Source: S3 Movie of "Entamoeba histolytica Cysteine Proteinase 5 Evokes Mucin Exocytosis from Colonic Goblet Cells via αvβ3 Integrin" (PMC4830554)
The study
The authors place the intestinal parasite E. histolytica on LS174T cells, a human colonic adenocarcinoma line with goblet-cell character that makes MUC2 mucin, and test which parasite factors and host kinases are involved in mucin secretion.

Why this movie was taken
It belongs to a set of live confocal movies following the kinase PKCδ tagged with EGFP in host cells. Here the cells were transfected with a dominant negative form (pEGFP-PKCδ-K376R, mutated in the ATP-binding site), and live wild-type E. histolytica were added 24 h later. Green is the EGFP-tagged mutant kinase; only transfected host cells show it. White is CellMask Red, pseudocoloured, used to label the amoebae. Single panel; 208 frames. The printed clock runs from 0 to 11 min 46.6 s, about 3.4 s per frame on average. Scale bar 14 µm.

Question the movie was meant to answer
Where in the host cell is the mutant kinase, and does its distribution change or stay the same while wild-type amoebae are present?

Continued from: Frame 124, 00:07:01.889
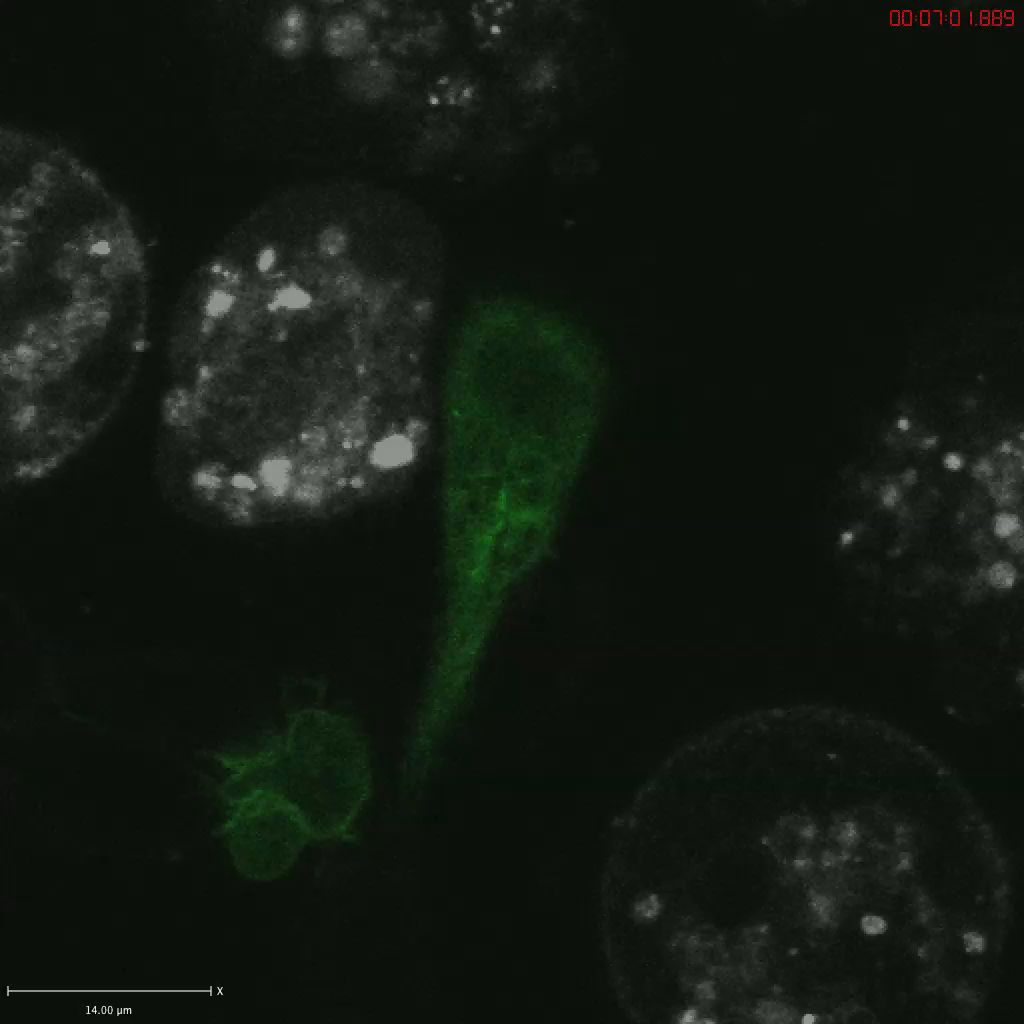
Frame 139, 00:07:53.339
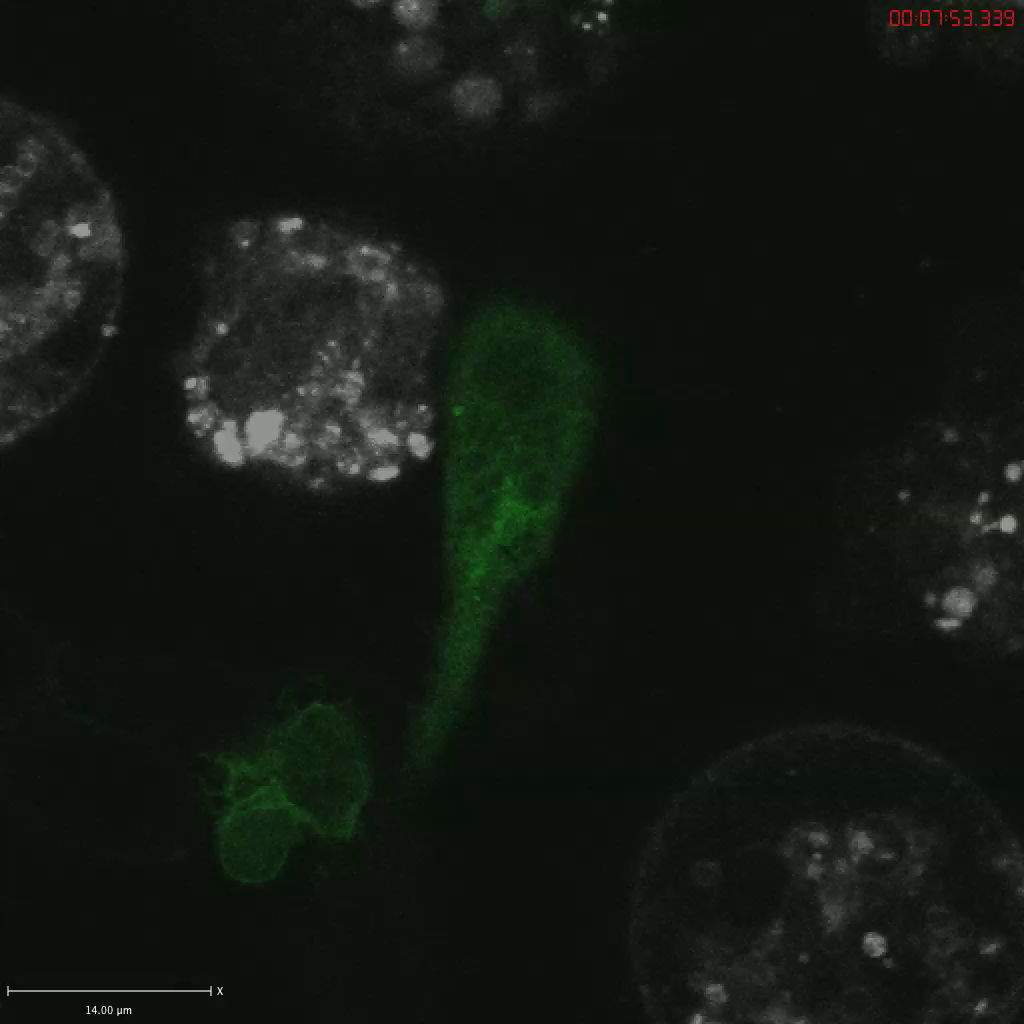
The amoeba beside the host's nuclear end draws in its clear lobes and becomes compact, as if cortical contraction recovers the blebs while endoplasm refills their space. In the first 24 s or so, the upper and lower lobes shrink as CellMask vesicles approach their edges. The large bodies persist through about 34 s, but within the next 10 s those at both ends break up, shift or dim together. Rolling or a height change could explain this coordinated turnover and some of the smaller cross-section, so the bodies' earlier stability does not establish fusion. The opposite amoeba's granular core withdraws about 4 µm.

The flattened neighbour's bleb persists with a kinase line at its base. Blebs in other cells often retract within a minute or two, so recovery here is probably slow.

In the host, the mutant kinase's net condenses into a juxtanuclear clump, through rearrangement or focus. The nuclear area rises from just over half to about two-thirds of cytoplasmic brightness as the cell's cross-section shrinks, so the slice is probably leaving the nucleus rather than kinase entering it. The amoeba-facing edge spot persists, but the surrounding membrane gains no kinase despite a gap of 1 µm or less.

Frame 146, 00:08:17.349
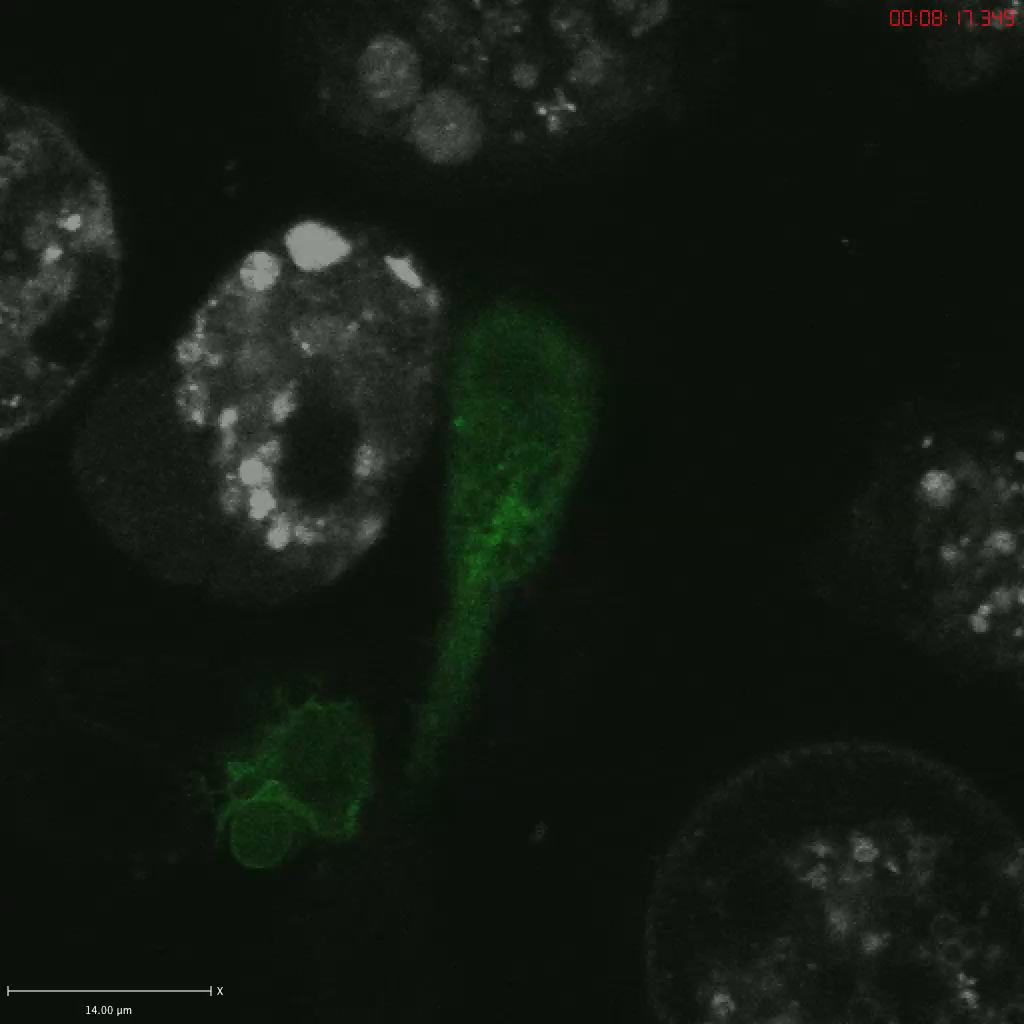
The amoeba beside the host's nuclear end ends its compact phase with another pressure-driven burst. For about 7 s it stays nearly still. Over the next 14–17 s a vesicle-free lobe, roughly 10 µm across, swells from its lower far side, away from the host, and granular endoplasm advances about 4 µm along the host's flank. CellMask vesicles line the lobe's base without entering, so cytoplasm probably again passes a cortical barrier. Meanwhile a dark body enlarges within the endoplasm to about 5 by 8 µm, perhaps a vacuole or the nucleus, while bright bodies appear on the upper side within 7 s. Rolling or a height change probably contributes to both.

The flattened neighbour's bleb shrinks slightly and rounds up, consistent with slow retraction, though focus could matter.

In the host, the mutant kinase opens again into a juxtanuclear net around dark bodies. The edge spot persists without spreading, and the membrane facing the amoeba gains no kinase despite a gap of 1 µm or less.

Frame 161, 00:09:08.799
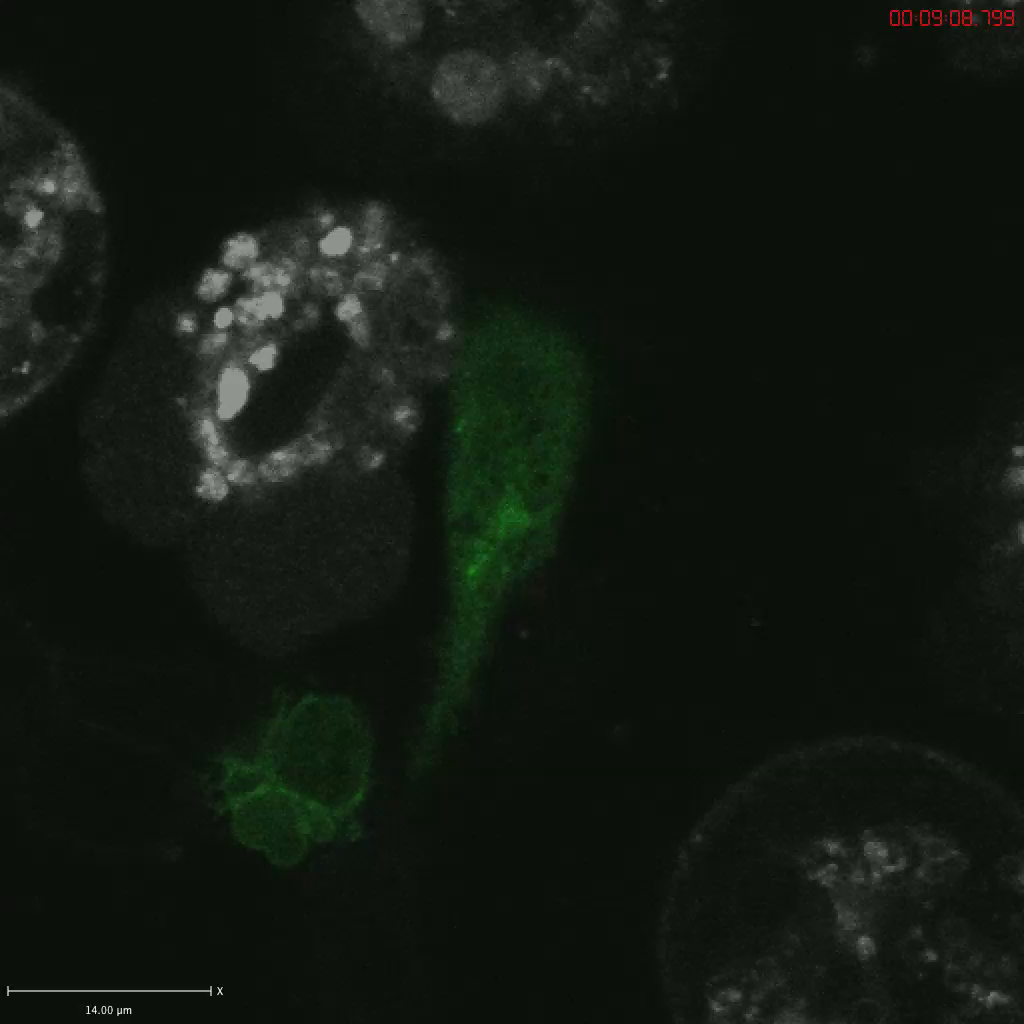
The amoeba beside the host's nuclear end redirects its pressure from one clear lobe to another. The far-side lobe persists while a second, vesicle-free lobe emerges from the underside by about 34 s, then swells within 10 s and reaches about 15 µm across. Granular endoplasm draws back about 4 µm from it, reversing the earlier advance along the flank. The dark body elongates to about 10 µm and tilts but persists, making a large vacuole more likely than the small, usually round nucleus. A CellMask body beside it stays compact for over 30 s, so fusion is credible there, whereas the large upper body breaks up within 17 s.

The flattened neighbour's bleb becomes a cluster of smaller, kinase-filled lobes; renewed blebbing weakens my slow-retraction reading.

In the host, the mutant kinase's net condenses into a juxtanuclear clump and streak, and the edge spot dims, then recovers. The amoeba's upper flank now has no resolved gap from the host, yet the rest of the apposed membrane gains no kinase. The opposite amoeba largely leaves the field.

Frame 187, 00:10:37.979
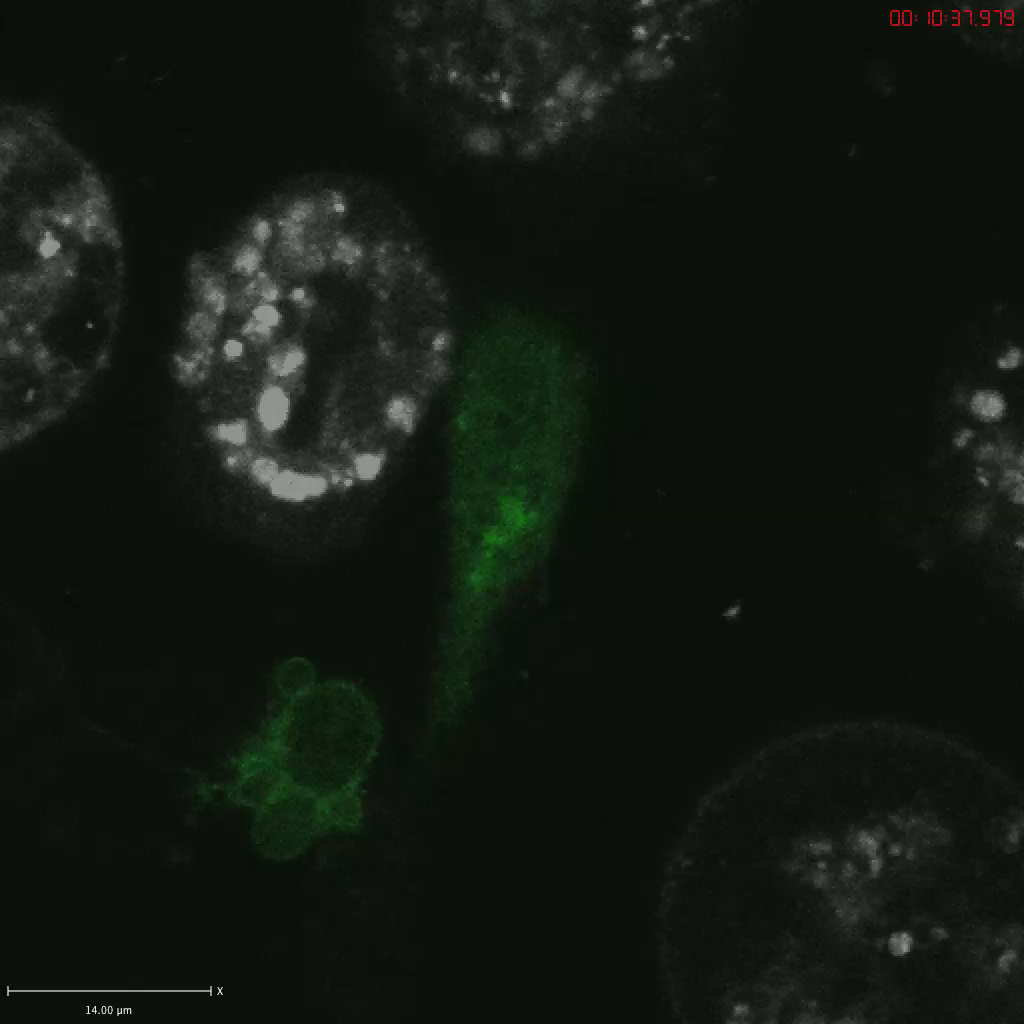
The amoeba beside the host's nuclear end goes nearly 90 s without a new burst, instead recovering its blebs slowly. Its far-side lobe disappears within about a minute and its underside lobe shrinks from roughly 15 to 9 µm across, fitting cortical reassembly and contraction, perhaps with some height change. The large CellMask body beside the dark compartment stays compact throughout, strengthening its reading as a stable endocytic compartment. Vesicles at the underside lobe's base consolidate by about 60 s into an elongated body that then persists, so fusion or tight packing is plausible. The dark compartment narrows and clouds, through shape change or focus.

The flattened neighbour adds a small kinase-rimmed bleb on its upper edge by about 45 s while the older ones persist, so membrane stress or cortical weakness continues without visible amoeba contact.

In the host, the mutant kinase stays in its juxtanuclear clump as the cytoplasm and thin process dim. The neighbour keeps its brightness under the same illumination, so the main cell is probably leaving the plane rather than simply bleaching. The edge spot weakens, and despite prolonged close apposition the amoeba-facing membrane gains no kinase.

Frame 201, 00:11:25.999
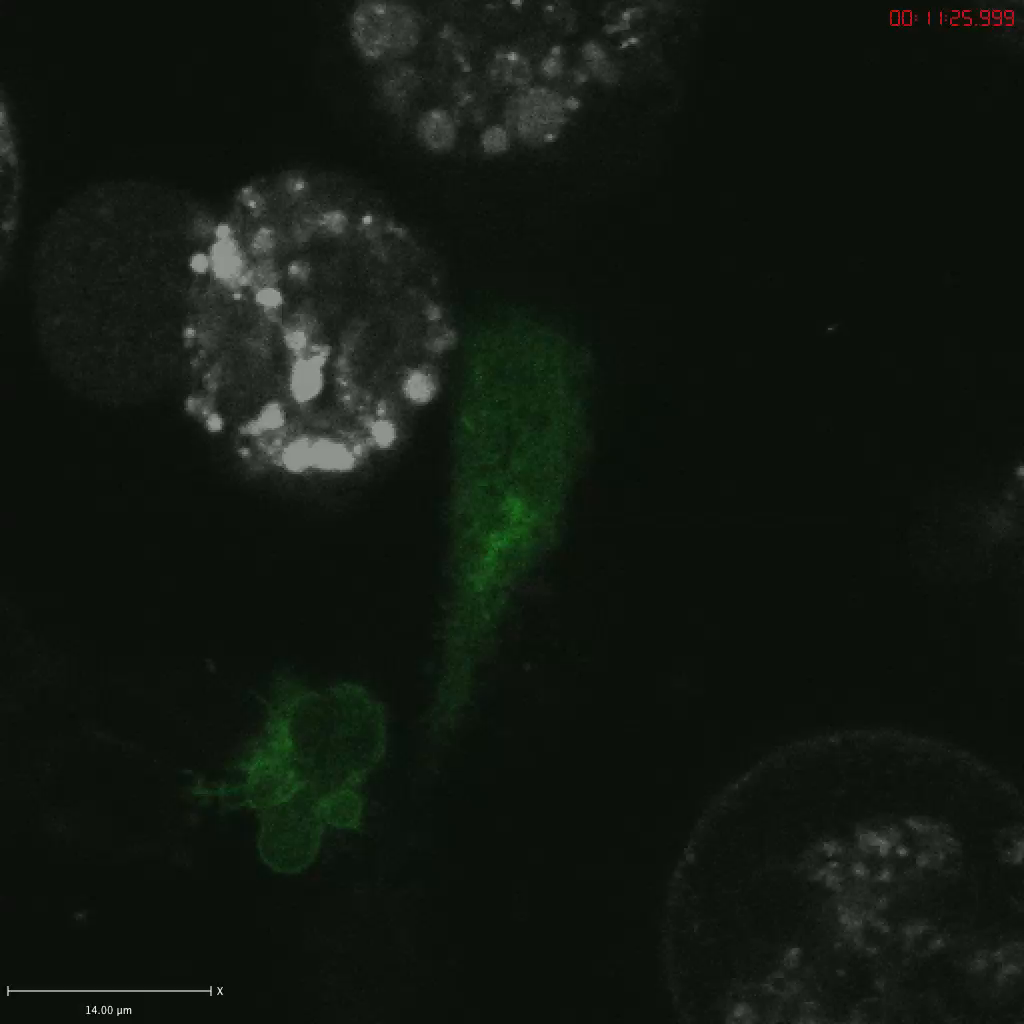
The amoeba beside the host's nuclear end breaks a quiet spell of about two minutes with another pressure-driven bleb, aimed away from the host. For the first 30 s its underside lobe slowly withdraws. Within the next 10 s a vesicle-free lobe roughly 12 µm across appears on its far side, then reaches about 15 µm in 7 s. CellMask vesicles line the base without entering, again suggesting a cortical barrier. The body beside the dark compartment becomes irregular, apparently by joining a neighbour, while the elongated lower body persists, strengthening the case for fusion or tight packing there. The neighbouring amoeba withdraws from the space the lobe enters.

The flattened neighbour loses its newest bleb over about 30 s, probably by retraction, while its lower bleb extends nearly 1 µm. Its cortex may therefore recover locally.

In the host, the mutant kinase's juxtanuclear clump loosens slightly. The closely apposed amoeba-facing membrane still gains none.

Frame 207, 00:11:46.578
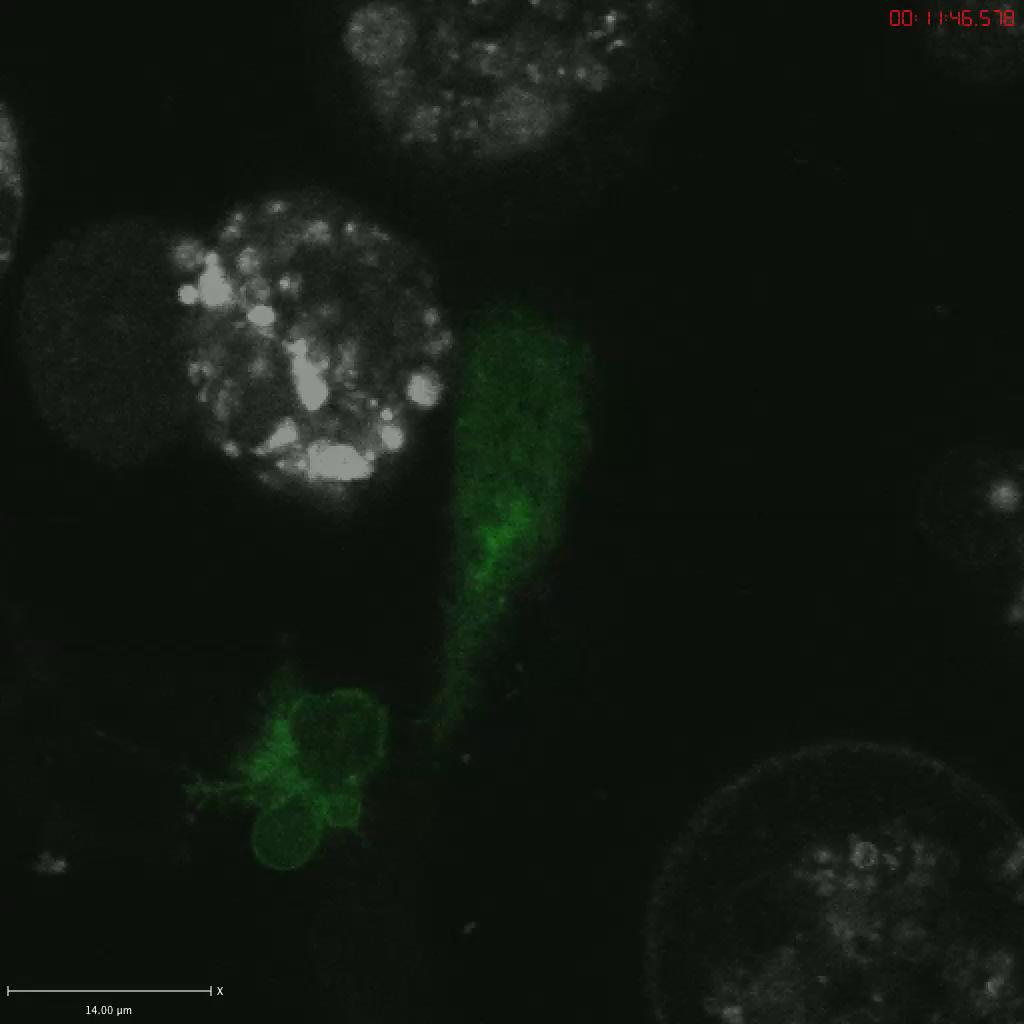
The amoeba beside the host's nuclear end passes from fast blebbing to slow adjustment. For about 10 s its far-side lobe only widens from roughly 15 to 17 µm, as expected when pressure falls or cortex begins to re-form. Then lobe, vesicles and large bodies turn together by about 5–8° and shift about 1 µm toward the process end, suggesting that the whole cell pivots on its contacts. The lobe still excludes almost all CellMask vesicles. The central and lower bodies survive the turn, further supporting stable compartments.

The flattened neighbour's lower bleb becomes rounder, while the kinase-rimmed ring beside it fades, by retraction or focus, and the irregular margin next to its body brightens slightly.

In the host, the mutant kinase's clump narrows into a juxtanuclear streak, and the amoeba-facing membrane gains none. Over nearly 12 min its distribution therefore stays cytoplasmic and juxtanuclear despite prolonged close apposition. The nuclear area now nearly matches the cytoplasm, probably because the plane has left most of the nucleus. One plane, one main cell and unproven contact limit this; without wild-type PKCδ here, the movie cannot attribute it to K376R.

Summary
The movie follows catalytically disabled PKCδ in LS174T cells as amoebae move around them. E. histolytica appears to move by pressure: contraction drives clear cytoplasm into blebs within seconds, then CellMask-filled vesicles follow, stay out, or the bleb withdraws. The main amoeba repeatedly redirected its outflow (3:05–3:12, 4:10–4:34, 9:08). Its clear lobe reached the host edge without a resolved gap at 5:01, and its body lay within about 1 µm from 6:17 and at some points with no resolved gap from 9:08, although contact was never proven.

In the main host cell, the mutant kinase was cytoplasmic at 0:00, with a strong juxtanuclear pool, probably Golgi or nearby membranes. That pool became patches (2:51), a small net (4:34), and clumps or streaks (7:53–11:46). Its contrast fell from nearly four times the cytoplasm to about two times by 5:00, then partly recovered, reflecting membrane rearrangement, focus drift or both. The membrane facing the amoeba did not gain kinase broadly. A flattened neighbour, separate in this plane since 1:15, began setting off blebs at about 4:10–4:35 and inflated a large one by 5:00, without visible amoeba contact. Mucin was not labelled, so secretion cannot be judged.

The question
In the main host cell, the mutant kinase lies in the cytoplasm and the juxtanuclear pool, and I see no sustained move to the plasma membrane. The amoeba-facing edge never exceeded the cytoplasm just inside it (0.76–0.97 throughout). In the companion movie of wild-type kinase with PMA, the same kind of measure over the whole outline rose from about 1 to 2; with wild-type kinase and amoebae it rose only from about 1.06 to 1.24. One spot just inside the amoeba-facing edge appeared near 5:00 as the clear lobe arrived, lasted to about 9:30 and did not spread.

The movie answers partly. The juxtanuclear pool changes shape, the main cell's section shrinks by about a third, and nuclear exclusion fades. The flattened neighbour had a kinase-rich margin from 0:00 (about 1.3 times its interior), before any bleb, so the mutant may associate with some cell edges, or the margin may be folded. Single cells, one plane, unproven contact and no wild-type PKCδ in this field prevent attributing the stability to K376R.

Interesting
1. Amoebic blebs often exclude vesicles, for nearly a minute by 6:17, before vesicles cross the base by 7:01. Cortex left behind may act as a sieve. The exclusion is clear; its cause is my guess. Imaging labelled actin in fast z-stacks, with and without myosin inhibition, would test it.

2. The flattened neighbour keeps kinase-rimmed blebs from about 4:30 to 11:46. This could mean weakened cortex, secreted amoebic factors, imaging stress or early death. I am fairly confident of blebbing, not of its cause. Amoeba-free controls, a membrane marker, and annexin V with a viability dye would help, and would show whether the rim is true kinase enrichment.

3. The main host cell's nucleus has about 40% of cytoplasmic brightness up to 5:00 but about 85% by 11:46. Focus drift is most likely, since the cell's section and process shrink together while the neighbour does not dim, which also argues against simple bleaching. The separate dark bodies that opened into the nucleus by 1:50 fit a lobed nucleus cut at changing height. Kinase entry is possible; in other cells PKCδ enters the nucleus during apoptosis. A nuclear marker and z-stacks would distinguish these.

